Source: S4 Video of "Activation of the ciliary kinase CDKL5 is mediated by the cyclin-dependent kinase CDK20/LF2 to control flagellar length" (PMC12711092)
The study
The authors use the two-flagellated green alga Chlamydomonas reinhardtii, together with mouse cells, to ask how the protein kinase CDKL5 is regulated and what it does in flagella and cilia. The Chlamydomonas gene is also called LF5; the lf5-2 mutant carries a deletion that removes the kinase domain and is considered a null.

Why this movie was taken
It belongs to a set of high-speed clips of swimming cells used to compare flagellar waveform between wild-type, lf5 mutant and transgene-carrying cells. This clip shows an lf5 cell transformed with a wild-type CDKL5-GFP transgene inserted at a random site in the genome. It is a single-panel, greyscale, transmitted-light view; GFP is not imaged. According to the methods, waveform movies were taken by DIC microscopy at 1,000 frames per second, with contrast adjusted afterwards; if every recorded frame was kept, the 178 frames cover about 0.18 s, but this is not stated for the file. No clock or scale bar is shown.

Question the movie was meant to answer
How do the two flagella beat, in shape and in timing relative to each other, and how does the cell move, when the mutant carries this transgene?

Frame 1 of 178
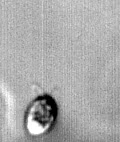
This is a single *Chlamydomonas* cell, a walled oval body with two flagella rooted at its anterior pole. In each flagellum, dynein motors slide the microtubule doublets of a 9+2 axoneme against one another, and linkages between the doublets turn that sliding into bends. In wild-type cells the pair usually beats as a breaststroke at roughly 50–60 Hz: extended flagella sweep back in the power stroke, then return folded close to the body, so the cell moves forward with a small backslip in each cycle. From earlier work, cells lacking LF5/CDKL5 build overlong flagella, and the kinase normally sits near the flagellar base. Extra length would change drag and bend propagation, so waveform tests how the axoneme performs. The question here is how it performs when a randomly inserted CDKL5-GFP supplies the kinase; the protein itself is not seen.

In this frame both flagella leave the narrower anterior end and diverge to opposite sides. One arches outward and bends over; the other is traceable only for a short stretch, probably because the rest has too little contrast or lies out of focus. Their true lengths therefore cannot be judged. The splayed pair fits a cell engaged in beating, but one instant does not give the stroke phase, synchrony or swimming direction.

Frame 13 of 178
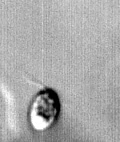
The cell passes from the end of its recovery stroke into a power stroke, and this turns a slight backslip into forward movement. Both flagella first rise ahead of the anterior pole as hooks; this places the arch in the first frame late in recovery and shows that the second flagellum is beating too. By frames 8–9 the clearer one has straightened, probably as the recovery bend runs out toward the tip. It then swings outward from its base, nearly straight, as dynein-driven sliding forms the next basal bend. The body slips back slightly until about frame 5, then advances most clearly from frame 9 to 13, since extended flagella push more water than folded ones.

The pair beats as a breaststroke, but not in exact step. The fainter partner flagellum stands roughly perpendicular to the body by frames 9–10, about three frames before the clearer one reaches a comparable angle once body tilt is allowed for. The partner is poorly focused, so the size of this lead is approximate. At full stretch the clearer one spans about three-quarters of a cell length, not obviously overlong, though its tip may be lost.

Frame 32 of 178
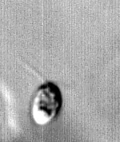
The cell completes a recovery stroke and starts another breaststroke, so one full beat can now be followed. After the power stroke, the clearer flagellum folds beside the anterior body by frames 16–19, a compact shape that reduces drag. It then rises ahead of the pole as a hook opposite its partner at frame 23, still curved near the tip at 26. This fits a bend that forms near the base and travels distally while dynein activity switches between opposing doublets. By frames 29–32 it is straight and sweeping outward again.

Similar poses recur about every 20–22 frames, or roughly 45–50 Hz if all frames were kept, close to the wild-type range. The body advances until about frame 16, slips back slightly by 23–26, then moves forward again. At frames 29–31 the fainter flagellum is again ahead, by about 25° or three frames of sweep after allowing for body tilt, so the lead of the first beat repeats. This is compatible with working axonemes, though not by itself evidence of transgene rescue.

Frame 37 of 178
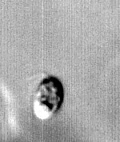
The cell runs through the main part of its power stroke. The clearer flagellum swings as a nearly straight lever, pivoting near its base by about 10° per frame; it stands roughly perpendicular to the body axis at frame 35 and points rearward by 37. Dyneins are probably driving the basal bend while most of the shaft stays stiff enough to push water sideways-on. The body moves forward throughout, by about a seventh of its length in five frames. At this scale viscosity removes any coasting, so thrust during the sweep must account for that advance.

At frame 37 the proximal stretch arches over the anterior end and the fainter distal part is angled back toward the flank, so folding for recovery is probably beginning. About 21 frames after the previous beat, this timing supports a regular rhythm. The partner is only a faint trace, but at 32–33 it already slants back toward the opposite flank, so it keeps its lead of about three frames.

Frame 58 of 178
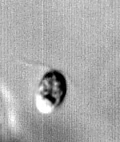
The cell completes another recovery stroke and is now in mid power stroke. The clearer flagellum curls from its base along the anterior flank at frame 41, confirming that its shortening at frame 37 was mainly folding rather than lost focus. By frame 47 both flagella stand ahead of the pole as near-mirror hooks, so they recover largely in phase, possibly helped by the fibre that links their basal bodies. The clearer one is straight by 52–53 and roughly perpendicular to the body axis at 58.

The body stalls near frame 41, slips back by a few percent of its length until about 51, then advances by about a fifth of its length in seven frames. Because viscosity makes motion reversible, net progress depends on the folded return differing from the extended sweep.

Matching poses recur after 22–23 frames, about 44 Hz if all frames were kept. The partner starts its outward sweep about two frames before the clearer flagellum and stands nearly perpendicular at 53–54, roughly two to three frames ahead. This is the third beat in a row with the same small lead, so the pair looks phase-locked with an offset rather than exactly synchronous.

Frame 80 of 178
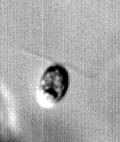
The cell completes another recovery stroke and re-enters its power stroke, with both flagella now traceable through the sweep. They form near-mirror hooks at frame 69, unroll distally at 73 and are almost straight levers by 76. The partner's shaft shows the same extended stroke, so both axonemes produce a working power stroke. It has probably come into focus as the cell slowly rolls about its long axis.

Allowing for body tilt, the partner stands about 15° ahead at frame 76 and still about 15–20° ahead at 80. At the sweep speed seen earlier, that is two to three frames, the same lead as in the previous beats. An oblique beat plane could account for part of it, but the offset stays steady, so the two flagella remain locked together.

The body advances until frame 62, stalls, slips back slightly by 73–75, then moves a tenth of its length between 76 and 80. Net gain over the near-complete cycle is about one-seventh of a body length. The roughly 23-frame period holds, suggesting stable dynein-driven oscillation.

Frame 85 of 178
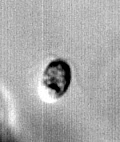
The cell finishes the effective part of its power stroke and turns toward recovery. The clearer flagellum, still nearly straight, passes perpendicular to the body axis around frame 81 and points rearward by 82–83. It reached that position near frames 35 and 58, so the 23-frame rhythm holds, about 43 Hz if all frames were kept. Its partner swings back toward the opposite flank, remaining about 10–15° ahead. That gap does not visibly widen, as expected for a beat that stays coupled.

By 84–85 the clearer flagellum arches over the anterior end while its fainter distal part trails back beside the flank, and the partner already lies close along the opposite side. New bends have therefore formed near the bases while the rest of each shaft is still being drawn rearward. The body advances by about one-seventh of its length but slows to roughly half speed by 85. With no coasting at this scale, that slowing means thrust is fading as the flagella align with the body.

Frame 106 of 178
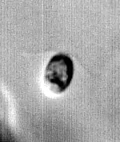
The cell completes another recovery stroke and drives into the power stroke, with both flagella now extended clearly enough to compare. By frame 89 they lie folded near the anterior pole. At 92 the partner already rises ahead as a hook while the clearer flagellum is still low, and by 95 both stand as hooks. At 99 the partner is almost straight while the clearer one keeps a distal bend. The partner starts its outward sweep near 94 and the clearer flagellum near 98, so the lead grows to about four frames at this turn, from about two in the preceding beats. During that gap the anterior end swings about 7° away from the partner's side, as expected when that flagellum pushes first. Both are straight levers by 103, and at 106 most of their angular difference can be explained by body tilt, so the beat stays coupled.

The body stalls, slips back by under a tenth of its length until 95–99, then advances about a fifth by 106. The 23-frame rhythm holds. At full stretch each traceable shaft spans roughly one cell length, giving no sign of gross overgrowth, though faint tips could be missed.

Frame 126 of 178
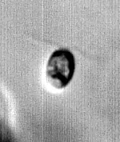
The cell repeats its recovery stroke and returns to mid power stroke, and the partner's recovery is now clear. At frame 109 its shaft arches from the base and trails beside the flank; by 113 it forms a hook ahead of the pole. At 119 the proximal part already reaches outward, with only the distal part still bent, as expected if a basal bend travels toward the tip.

The clearer flagellum is still curled at 119, and at 123 it is about 20–25° less advanced than its partner after allowing for body tilt. The gap narrows by 126, so the partner's lead is largest at the recovery-to-power transition and the pair keeps its coordination. While the partner pushes first, the anterior end again swings about 8° away from its side between 117 and 123, so the lead steers the body slightly within the beat.

The body advances until 109, slips back nearly a tenth of its length by 119, then gains about one-seventh by 126. The period is about 21–23 frames.

At 123 the partner spans roughly 1.2–1.3 cell lengths, nearly to the field edge, longer than it appeared before. Modest overgrowth cannot be excluded.

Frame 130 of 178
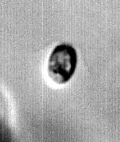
The cell runs through the later part of its power stroke, and the flagella begin to turn to recovery. Both still sweep as nearly straight levers at first: the clearer one passes roughly perpendicular to the body axis at 126–127 and points slightly rearward by 128. Two 23-frame cycles separate this from the same pose near 81, so the dynein-driven rhythm remains stable.

The partner stays about 10–15° ahead through 127 and by 129 slants back beside its flank with its proximal part already curved. The small lead therefore persists into the late power stroke without a clear loss of coupling. By 130 the partner lies close along the body and the clearer flagellum arches over the anterior end with its distal part still trailing outward, so new basal bends are starting to fold both, the partner first.

The body advances about an eighth of its length over four frames, slowing toward the end but not yet stalled, so some thrust continues.

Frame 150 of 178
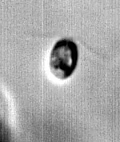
The cell completes another recovery stroke and is back in power stroke, with the partner again leading. At 133 the partner is already curled beside the anterior end while the clearer flagellum is barely traceable. By 137 the partner rises ahead as a hook, and by 140 both do. At 143 the partner is nearly straight while the clearer one still arches. Allowing for body tilt, the gap is more than 30° at 145 and narrows to about 15–20° by 147–150, so the lead repeats without growing into a slip. As in the two previous beats, the anterior end swings about 8° away from the partner's side (139–146) while that flagellum pushes ahead. In wild-type cells the cis and trans flagella have different intrinsic frequencies and are held together by coupling, with the cis lagging by about 5% of a cycle (PMC3973360); that asymmetry could explain part of the lead, which is two to four frames of 23 here, but no eyespot identifies which is which.

The body stalls by 133, slips back nearly a tenth of its length by 140–143, then advances about a fifth by 150. The clearer flagellum is roughly perpendicular at 150, five 23-frame cycles after 35, about 43 Hz if all frames were kept. Such regularity points to steady dynein-driven oscillation. Without an untransformed lf5 cell for comparison, it cannot be credited to the transgene.

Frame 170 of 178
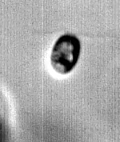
The cell completes another recovery stroke and returns to power stroke, but the two flagella exchange their lead. Both are folding by 153. At 157 the partner curls beside the anterior end, yet by 158–160 the clearer flagellum already stands ahead as the larger hook, so the exchange begins during recovery. By 167 the clearer flagellum is a straight lever, while the partner still carries a distal bend. At 170 both are extended, with the clearer one roughly 20–25° further back after allowing for body tilt.

The partner stays near its schedule, taking about 24 frames, whereas the clearer flagellum completes this cycle in about 19–20 frames instead of 23. The offset therefore shifts by about five frames, from a partner lead of nearly three to a lag of about two, after seven beats with the partner ahead. A fixed lead from cis–trans asymmetry now looks less likely as the whole explanation; cycle-to-cycle phase fluctuation is an alternative, although cell roll could alter the apparent angles. The anterior end also swings about 7° toward the partner's side between 161 and 169, the reverse of the three previous beats, as expected if the clearer flagellum pushes first.

The cell advances until about 153–157, slips back just under a tenth of its length by 163, then gains about an eighth by 170, so propulsion tolerates this small timing change.

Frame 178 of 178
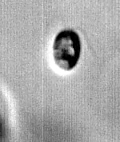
The partner flagellum finishes its power stroke after the clearer one, and this late push turns the cell back toward its earlier heading. The partner passes perpendicular to the body axis around 172–173, near its 23-frame schedule, and sweeps about 7° per frame. By 177–178 it trails beside its flank with a curved proximal shaft, probably as a new basal bend starts recovery. The clearer flagellum is traceable only early on, so it may have begun folding or lost contrast along the DIC shear direction.

Meanwhile the anterior end swings roughly 10° away from the partner's side, as expected when that flagellum supplies most of the remaining thrust. This supports the exchanged lead as a real timing change. The body advances about a tenth of its length, mostly by 174, then nearly stalls.

Across about eight beats, the axonemes sustain a coupled breaststroke and net forward swimming despite this small phase change. Rescue by CDKL5-GFP, or restored flagellar length, still needs comparison with lf5 and wild-type cells.

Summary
A *Chlamydomonas* cell swims by breaststroke. Axonemal dyneins bend each flagellum, which sweeps back extended to push water, then returns folded with less drag. Since viscosity removes coasting, only this shape difference gives net progress. Times assume every 1,000-per-second frame was kept.

The first recovery ended at frames 1–8, and the power stroke pushed the cell forward by 9–13 ms. Matching poses then recurred about every 23 ms (near 43 Hz) for nearly eight beats, with mid power strokes near 35, 58, 81, 103–106, 126, 150 and 170–173 ms. In each recovery the cell stalled and slipped back by up to a tenth of its length. Overall it advanced about 1.6 body lengths, roughly a fifth per beat. The partner flagellum led by about two to four frames in each of the first seven power strokes (to 150 ms), most clearly at the turn from recovery to power stroke from 94 ms on. In the last beat the clearer flagellum took only 19–20 ms and led by about two frames near 167–170 ms; the partner's later push swung the anterior end back by 172–178 ms.

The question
The movie answers this partly. Both flagella make a breaststroke: recovery hooks ahead of the pole (frames 47, 69, 95, 140, 160), distal unrolling (73, 99, 119, 143), then nearly straight power strokes (76, 103, 126, 150). They stay coupled with an offset of about a tenth to a sixth of a cycle, which reverses once. The cell swims forward with a small backslip each cycle.

The distal flagella are faint in the late power stroke and early fold, though the basal bends can be followed (85, 130). Flagellar length is uncertain. Neither lf5 nor wild-type cells appear and GFP is not imaged. In the study's companion clips, if taken at the same rate, one wild-type cell beats about every 21 frames. Among the four lf5 cells, two move with a cycle of about 33–37 frames and another of about 25, and in at least two cells one flagellum is folded while the other is extended, which never happens here. The transgene cell is thus nearer the wild-type example, but single cells cannot demonstrate rescue.

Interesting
1. The flagella exchange their lead near frames 158–170 without losing coordination. The clearer one shortened a single cycle while the partner kept its schedule. This could be phase noise within basal coupling, on top of a cis–trans asymmetry that would explain the earlier lead. It could also be the start of a phase slip, though slips in wild-type cells bring a reduced beat envelope (PMC3973360) and none is obvious here. Confidence is moderate, because roll alters apparent angles and the clip ends within that beat. Long recordings with the eyespot identified, including mutants lacking the distal striated fibre, would test it.

2. The anterior end swings according to which flagellum pushes first. It turns 7–8° away from the partner's side when the partner leads by three to four frames (95–101, 117–123, 139–146), only about 3° when the turns are two frames apart (47–54, 70–73), and about 7° the other way when the lead reverses (161–169), before swinging back by roughly 10° (172–178). Brief timing differences could therefore steer the cell within one beat. Confidence is moderate to good for the association in this cell, but out-of-plane motion is unmeasured. Correlating phase difference with turning over many beats, ideally in three dimensions, would test it.

3. The partner spans about 1.1–1.3 cell lengths at full stretch (123, 146, 168–173), the clearer flagellum about 0.9–1. In the companion clips, projected flagella are about 0.8–0.95 cell lengths in the wild-type cell and roughly 1.3–1.7 in three of four lf5 cells. The flagella here may be modestly long, perhaps because a randomly inserted transgene restores length incompletely, or the cell body may simply be small. Confidence is low. Measuring fixed flagella alongside CDKL5-GFP level in several transformants, with lf5 and wild-type controls, would separate these.

